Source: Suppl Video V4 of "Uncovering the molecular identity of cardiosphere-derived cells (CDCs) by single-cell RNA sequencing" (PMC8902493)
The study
The authors compare CDCs, cells grown from human heart biopsies through a 3D sphere stage with growth factors, with other human heart cells such as cardiac fibroblasts (CFs). They also test what extracellular vesicles (EVs) released by infant or adult CDCs and CFs do to other cells.

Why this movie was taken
By file order it belongs to Videos V1–6, the scratch (migration) assay on primary human endothelial cells. Proliferation was blocked with mitomycin C, a cell-free scratch was made in the cell layer, and the area was filmed for 48 h. Conditions were full endothelial medium (positive control), serum-free medium (negative control), or serum-free medium with infant or adult CDC- or CF-EVs. Which condition this file shows is not stated. Single greyscale panel, no fluorescent marker mentioned; the scratch runs horizontally. The printed clock runs from day 0, 0:00 to day 2, 0:00; a scale bar in µm is at lower left.

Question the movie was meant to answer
How do the endothelial cells behave around the scratch over two days, and does the cell-free area change?

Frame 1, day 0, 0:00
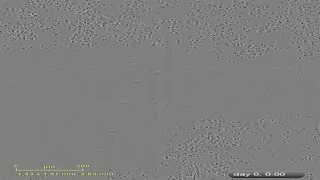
The endothelial cells filmed here normally line vessels as a thin sheet, held together by VE-cadherin junctions and anchored to matrix through integrins. In other endothelial layers, a scratch removes neighbour contact, and edge cells respond by polarising, extending Rac-driven lamellipodia into the free space and pulling followers along through their junctions. Growth factors such as VEGF and FGF strengthen this response. Because mitomycin C blocks division, closure here should depend mainly on migration and spreading, and the assay asks whether medium or EV cargo can sustain these. The condition in this file is unknown.

At time zero the layer is freshly interrupted. A nearly cell-free band separates an upper population from a lower one, and no cells clearly bridge it. Neither side is an intact monolayer: the upper cells form dense clusters with bare patches behind the margin, while the lower side has one dense group, scattered cells beside it and a large nearly empty stretch. Scratching may have torn cells away there, or attachment may have been uneven. Many cells look compact, without resolvable protrusions, so they have probably not yet spread toward the gap. The faint marks within it could be residue or a few very flat cells. Cells at these open borders have room to move, but patchy contacts could limit sheet-like advance.

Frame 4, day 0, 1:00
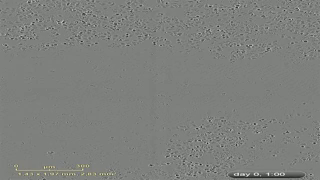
In this first hour the endothelial margins hold their position. The upper border keeps the same outline, including its lower-hanging cluster, and the dense group across the gap keeps its front, so no net closure is visible. A delay like this is plausible: in other endothelial layers, edge cells need time to build actin protrusions and new integrin adhesions and to reorient before the sheet visibly advances.

Within both populations the cells look less crowded and lower in contrast, with scattered dark compact spots among flatter-looking neighbours. Cells could be flattening and re-anchoring after the scratch, but the change spans the whole field, deep cells included, so a focus or image-quality shift could explain much of it. It cannot be taken as cell loss.

The larger elongated marks in the gap have gone while tiny specks remain, so those marks were more likely loose residue or an image artefact than adherent flat cells. Nothing yet separates the possible media or EV conditions.

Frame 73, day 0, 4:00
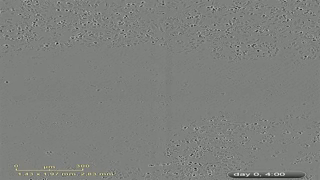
The endothelial cells are rearranging and spreading locally, but neither population has begun a sustained advance across the gap. Over these three hours both main fronts stay almost in place. Behind the upper margin, though, short elongated profiles now occupy some formerly bare patches, a shallow notch in the edge has become less distinct, and the compact cells have changed position. These cells are therefore motile and attached enough to spread, probably through actin-driven protrusion and new integrin adhesions. Internal bare patches also offer free space, so some of this movement may fill holes rather than push the sheet forward.

The lower group looks flatter, with fewer compact cells, but its border does not move clearly. A few isolated dark bodies appear within the gap and then stay put. They arise away from the margins, so they are more likely settled floating cells or debris than migrating leaders.

Slow closure this early fits either a normal delay or weak migratory stimulation, so it does not identify the condition.

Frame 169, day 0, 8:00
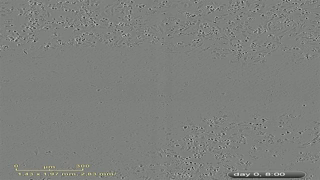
The endothelial cells are moving mainly relative to one another, and the layer is coarsening into clusters and strands rather than advancing as a sheet. Behind the upper margin, cells gather into tighter groups while bare patches open or widen between them, and more elongated profiles and curved files appear. The lower group also breaks into clumps separated by clear spaces. This regrouping builds gradually over the four hours, so earlier filling of some bare patches did not lead to a continuous layer.

Cell-cell adhesion and actomyosin contraction probably outweigh spreading here. Weak matrix anchorage or limited growth-factor support could favour this, but so could a layer that was patchy from the start.

The scratch remains open. Most of both fronts hold, with only about 30 µm of advance by the low-hanging upper cluster and one elongated profile just beyond the upper margin, possibly a cell moving out. An isolated rounded body in the gap loses its contrast within the first hour, and a fainter, flatter profile then lies within about 30 µm of the same spot. A stray cell has therefore probably attached and spread there, although one cell leaving and another arriving cannot be excluded. Poor closure still does not identify the condition.

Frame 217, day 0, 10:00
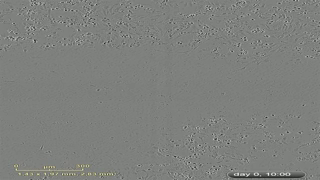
The endothelial cells keep sorting into strands around open patches, and the scratch stays open. In the upper population, compact cells now line up in arcs and short files bordering bare areas, with elongated cells between them. The lower group also loosens into branching files, with wider clear spaces inside it. This continues the earlier coarsening, and it resembles the networks endothelial cells form on soft gels, where their pulling strains the matrix and reorients neighbours (PMC4133044). If these cells sit on rigid plastic, as is likely, direct pulling through junctions is the better guess.

Most of the upper margin holds its line, while slender profiles extend just past the low-hanging cluster, visible by 9:00 and still there at 10:00. They are probably individual cells polarising into the gap, a scouting response without followers. The elongated profile beyond the margin noted at 8:00 does not progress, so it is weak evidence for outward migration.

A few edge cells become compact and high in contrast by 9:00, then shift along the margin. Contraction or weakened attachment could explain this; death is not shown.

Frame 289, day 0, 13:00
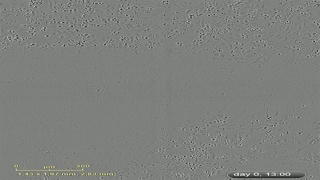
The endothelial cells are now sending slender processes into free space, but the scratch still does not close because few cell bodies follow. On the lower side, scattered cells gather into a short strand facing the gap, and by 12:00 one or more thin processes project from it toward the opposite margin and persist at 13:00. They are probably actin-rich protrusions of polarising cells. Faint elongated profiles also run between this strand and the dense group beside it, so cells may be linking sideways within their own side as well as probing outward.

The lower group's front barely moves while its interior keeps rearranging. Across the gap, most of the upper margin holds its line. Slender profiles beside the low-hanging cluster change position and orientation without a steady advance, which supports individual scouting over collective migration.

Motility is thus sustained at 13 h, but weakly directed into the scratch. Patchy neighbour contacts or limited stimulation could explain this; the condition remains unresolved.

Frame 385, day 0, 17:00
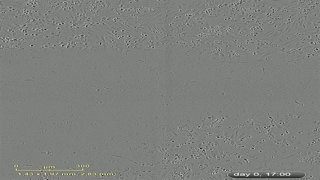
Single endothelial cells are now leaving both margins and crawling well into the scratch, while the sheet behind them stays put. The movie is squeezed about 2.4-fold across the gap, and the distances here allow for that. Below the low-hanging upper cluster, one elongated cell lies clear of the edge at 14:00 and has moved about 125 µm straight outward by 16:00. It becomes fainter, so it has probably flattened, and by 17:00 it slides some 90 µm along the gap instead. Two others move outward more slowly, one by about 100 µm over the four hours. Free space can therefore be entered quickly, at roughly 60 µm per hour, so neither the substrate nor the motility machinery is blocking migration. Weak junctional coupling may explain why neighbours do not follow.

On the lower side, the long process noted earlier shortens by 15:00, so it was a transient probe. A slender profile beside it separates from the strand and moves about 120 µm outward by 16:00, then also turns along the gap. Other cells extend sideways from the dense group into the emptier stretch, so free space attracts movement in directions other than across the scratch. Net closure remains negligible, and the condition unresolved.

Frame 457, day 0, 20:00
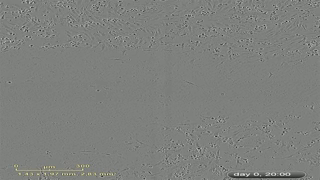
The endothelial cells that have left the sheet keep crawling, but their outward runs stall or turn before they reach the other side. Beyond the upper margin, a lone cell turns from elongated to compact by 19:00 and three-pronged by 20:00, moving about 55 µm outward and 30 µm along the edge. Its several protrusions probably compete, leaving no stable front-rear axis. Another off the same margin slides some 110 µm along the gap with no outward gain. Near the opposite front, an isolated cell reshapes and moves about 55 µm along the gap while returning some 40 µm toward its own side. The movement is therefore active but poorly held on an outward course, and no strong directional cue is evident.

The flattened scout becomes distinct again about 300 µm beyond its margin, close to where its faint trace lay at 17:00, so it had not died; it now pauses there. At the far end of the gap, a flat stray cell gives way to a rounded body by 19:00 that stays put, probably the same cell losing its spread shape.

Beside the dense lower group, thin processes give way to branched, spread cells in the emptier stretch, supporting lateral colonisation. In the upper layer, files and bare patches keep rearranging. Both main fronts nearly hold, leaving the condition unresolved.

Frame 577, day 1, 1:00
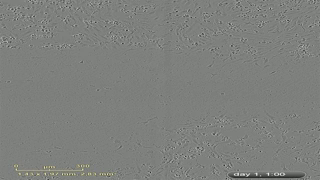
The endothelial cells keep crawling without turning that motion into closure, and several scouts turn back toward the side they came from. One cell beyond the upper margin travels about 155 µm along the edge over these five hours. It first drifts some 50 µm back toward its margin, then moves about 80 µm outward after 23:00, and is compact by 1:00. The scout that had reached deepest into the gap returns about 90 µm toward its margin while moving 100 µm sideways. Speed is therefore not what limits them; they more probably lack a sustained cue pointing across the gap. The three-pronged cell elongates, compacts and elongates again almost in place, while companions near it at 23:00 do not keep advancing. Such cycling suggests protrusions that fail to stabilise as a leading front. More slender cells lie just outside the low-hanging cluster by 1:00, so scouting continues.

Behind the edges, clustering strengthens. Part of the upper layer gathers into a tight, high-contrast knot that persists from 21:00, and the lower group's strands now enclose rounder open patches, as if tension were drawing cells into cords. Cells also spread farther into the emptier stretch beside it. Both main fronts still nearly hold after 25 h, so a brief start-up delay no longer explains the poor closure; weak stimulation or the patchy layer could.

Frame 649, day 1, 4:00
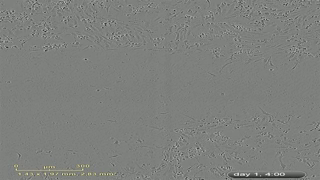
The endothelial cells switch between crawling and stalling, so scouts probe both sides of the scratch but do not build an advancing front. The lone cell that had travelled along the upper margin slips about 35 µm back toward it by 2:00, becomes rounded, then sits compact in the same place, having probably lost its polarity or weakened its adhesion. Farther along that edge, the faint, slender scout seen at 2:00 may have become the rounded body present there from 3:00. Contraction, partial detachment or damage could each explain this; death is not shown.

Other cells move more persistently. A long process below the low-hanging cluster becomes distinct by 3:00 and remains at 4:00, while a slender cell opposite shifts about 40 µm outward, tip and tail together, so its body is translocating rather than only stretching. Beside the dense lower group, a slender pair parts. One partner crawls about 155 µm along the gap in three hours, passing into the emptier stretch; the other moves some 60 µm over the last two hours, slightly more across the gap than along it. Partners can thus separate cleanly, which fits weak cell-cell coupling among scouts.

The tight knot persists, with elongated cells now fanning from its gap-facing side, and both main fronts nearly hold.

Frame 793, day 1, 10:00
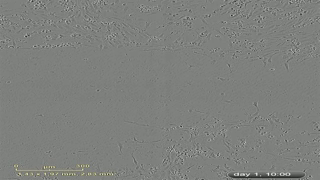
The endothelial cells now release scouts from both sides of the scratch, and some hold a course for hours, but each travels alone or in a short file. The long process below the low-hanging upper cluster gives way to a spindle-shaped cell clear of the edge by 7:00, so that cell probably let go. It keeps going outward, about 130 µm across the gap between 6:00 and 10:00. A second spindle leaves the same margin, is compact at 9:00, and probably falls back, ending some 60 µm along the edge with little outward gain. In the emptier lower stretch, the fastest free cell covers more than 300 µm along the gap in six hours, so polarity can persist at about 50 µm per hour.

Opposite, the persistent scout lengthens into a hook reaching about 200 µm into the gap by 8:00. By 9:00 a small cell lies free ahead of its bent tip and then shifts along the gap, while the rest shortens with its base still close to the group. The hook was therefore probably several cells linked end to end.

Below the tight knot, outgrowths shrink by 7:00 and re-form by 9:00, suggesting repeated protrusion and retraction. The rounded body nearby never moves, so it is no leader. Upper edge cells form files parallel to the border, and weak junctional coupling could explain the missing followers. Both main fronts nearly hold.

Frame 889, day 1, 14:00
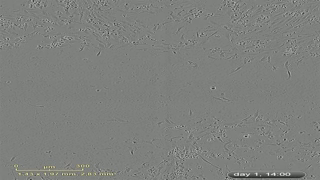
The endothelial cells are sending scouts from more of the upper margin, and one reaches the middle of the scratch, but no coherent front follows. The spindle released earlier from below the low-hanging cluster advances about 105 µm farther across, to roughly 300 µm beyond its margin. It is three-pronged at 12:00, turns sideways by 13:00, and is probably the rounded, bright-rimmed body lying there at 14:00. A similar body appears within the lower group by 13:00. Adhesion loss or contraction is likelier than mitosis under mitomycin C, but death remains possible. Migration far from neighbours thus looks fragile.

The hooked scout from the lower group shortens by 11:00, leaving a second free cell ahead of it. That cell then travels about 120 µm along the gap and by 14:00 lies against the small cell that left before it; the contact may be chance. In the emptier stretch, the fast free cell now turns and moves about 100 µm outward, so its earlier sideways course was not fixed.

Below the tight knot, an outgrowth lengthens to about 200 µm and shows two linked segments, probably one cell following another. Other spindles lean out from the low-hanging cluster, and slender cells emerge beneath the formerly straight stretch of border, so its edge-parallel file was not permanently restraining them. Net closure is still small.

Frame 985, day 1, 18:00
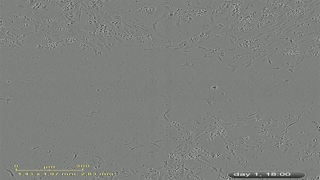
The endothelial cells still lack a continuous front, but some now leave in linked chains, and free cells crawl more persistently. Below the tight knot, the scout joins a neighbour through thin processes at 15:00. A spindle lies farther out by 16:00, nearly 300 µm beyond the margin and probably released from that chain; it lengthens by 17:00 and is compact by 18:00, while the connections behind it thin and rearrange. Beneath the low-hanging cluster, end-to-end elongated cells now extend from the margin, suggesting some junctional or contact-guided following.

Above the emptier lower stretch, the fast free cell moves about 125 µm along the gap and 95 µm across it by 17:00. A slender pair nearby travels roughly 145 µm along and 65 µm across. Both courses are oblique, so these cells gain ground toward the other side without making straight for it. The lower group also raises a bent process and a long strand into the scratch.

The rounded body in the gap barely moves for four hours, so it is probably poorly attached or dying. Two cells that had met close by rearrange into a three-pronged figure and stay spread, so the ground there still supports attachment and the rounding is more likely a fault of that one cell. The gap remains open.

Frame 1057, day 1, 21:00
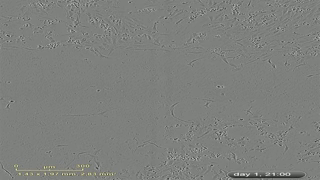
The endothelial cells keep stretching into long, thin shapes without building a front. From the lower group, the bent process grows hour by hour from about 150 µm into a smooth arc of about 250 µm, still joined to the border by a thin thread. Its thicker stretches are separated by thinner ones, so it is more probably several cells linked end to end than one stretched cell. Its tip moves about 60 µm outward while its foot shifts along the border. Deep in the gap, two slender cells lie end to end and pull out into a line over 200 µm long, again a short file with no front behind it.

Behind the arc, cells gather around two clearer, rounded openings, consistent with tension drawing them into cords. A branched cell appears just ahead of this border, while the long strand nearby shortens.

Off the upper margin, a lone spindle travels about 110 µm along the gap and veers some 60 µm back toward its own side. The rounded body drifts about 30 µm, so it is not fixed, and becomes two-lobed; fragmentation is likelier than division under mitomycin C. The gap stays open.

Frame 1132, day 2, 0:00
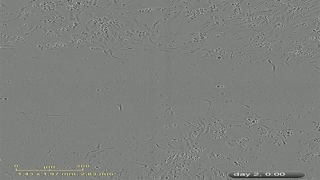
The endothelial cells end the two days still releasing and withdrawing scouts, leaving the scratch open. The long arc loses its link to the lower group by 22:00 and remains as a shorter free remnant, three-pronged at 0:00, probably one or two cells left after a junction or rear adhesion gave way. Behind it, slender cells realign as a fan facing the gap by 23:00 and one rounded opening loses its outline, so the cords are still being remodelled.

The two slender cells deep in the gap part and move away from each other along it, ending nearly 300 µm apart. Under the low-hanging cluster, the long outgrowth collapses to a compact body by 22:00 and is drawn back about 100 µm to the margin, suggesting retraction or weakened adhesion. Files thus break up repeatedly, as expected if junctions between scouts cannot hold tension.

The two-lobed body neither spreads nor separates, further disfavouring division. After 48 h, the dense parts of both margins lie mostly within about 50 µm of where they began, with outgrowths fringing them, and only about a sixth of the initially free area shows cells. Motility persists without collective closure. This fits weak migratory stimulation, but the patchy layer could also explain it, so the condition stays unidentified.

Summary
Endothelial cells normally form a sheet in which VE-cadherin junctions link neighbours and integrins grip the matrix. With division blocked, closing a scratch depends mainly on edge cells polarising, crawling and drawing followers along; in other endothelial cultures leader cells pull followers through tensed junctions (PMC8110786). Here the layer was patchy from time zero, especially on the lower side. Over the first 4 h the cells probably flattened and rearranged while both margins held. From about 8-10 h they sorted into files and clusters around bare patches, probably because cell-cell tension outweighed spreading. Thin processes reached into the gap by 12-13 h, and from about 14 h single cells left both margins, some moving more than 100 µm outward within two or three hours. By 17-25 h most of these scouts had stalled, turned along the gap or headed back. Later ones did better: one reached about 300 µm beyond its margin by 38 h and then rounded up, and another covered more than 300 µm along the gap in six hours. Short chains formed from 29 h on the lower side and from about 38 h on the upper side, but they repeatedly withdrew or broke into single cells. At 48 h the cells were still motile and elongated, and no coherent front had formed.

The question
This movie answers the behavioural question clearly. The endothelial cells stay motile, regroup behind the edges and release scattered scouts, but they do not close the scratch. The dense parts of the margins end mostly within about 50 µm of their starting positions, facing a gap of roughly 600-800 µm, although outgrowths fringe them. Of the area free of cells at 1 h, about 17% shows cells at 48 h (12-23% depending on the detection threshold). In Supplementary file 2, another movie of the series, the same measure reaches about 74% (53-85%), so closure without division is possible in this assay and would have been detected. The other four movies from files 3, 4, 6 and 7 fill about 14-40%. The movie does not answer what any treatment does, because the conditions are not stated in the files: poor closure fits weak stimulation, such as serum-free medium, but ineffective EVs or the patchy layer could look the same.

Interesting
First, cells gather into cords and clusters around open patches (8:00-10:00 onward). This could be early network formation, or retraction from weak anchorage. I am confident of the regrouping, not its cause. VE-cadherin and focal-adhesion imaging, a ROCK inhibitor and different matrix coatings would help separate these.

Second, scouts crawl well, at up to about 60 µm per hour, yet recruit no sheet. They move outward first, then many turn or come back, and linked files come apart. Weak junctional coupling, or a missing directional cue, could explain this. I am confident about the missing followers and fairly confident about the turning, because the tracks allow for the image being squeezed about 2.4-fold across the gap. Junction labelling and a VEGF gradient would test it.

Third, the scout that travelled farthest from the low-hanging upper cluster probably became the rounded body seen at 38 h, which is two-lobed by 45 h and does not spread or separate by 48 h. Other lone scouts also round up, one at 26 h and probably another at 27 h, so isolation from neighbours may weaken adhesion or survival. The body could be a dying cell, two loose cells or, less likely under mitomycin C, a stalled division. I am fairly confident of its origin, not of its fate. Annexin V, a caspase reporter and a DNA label would distinguish these.

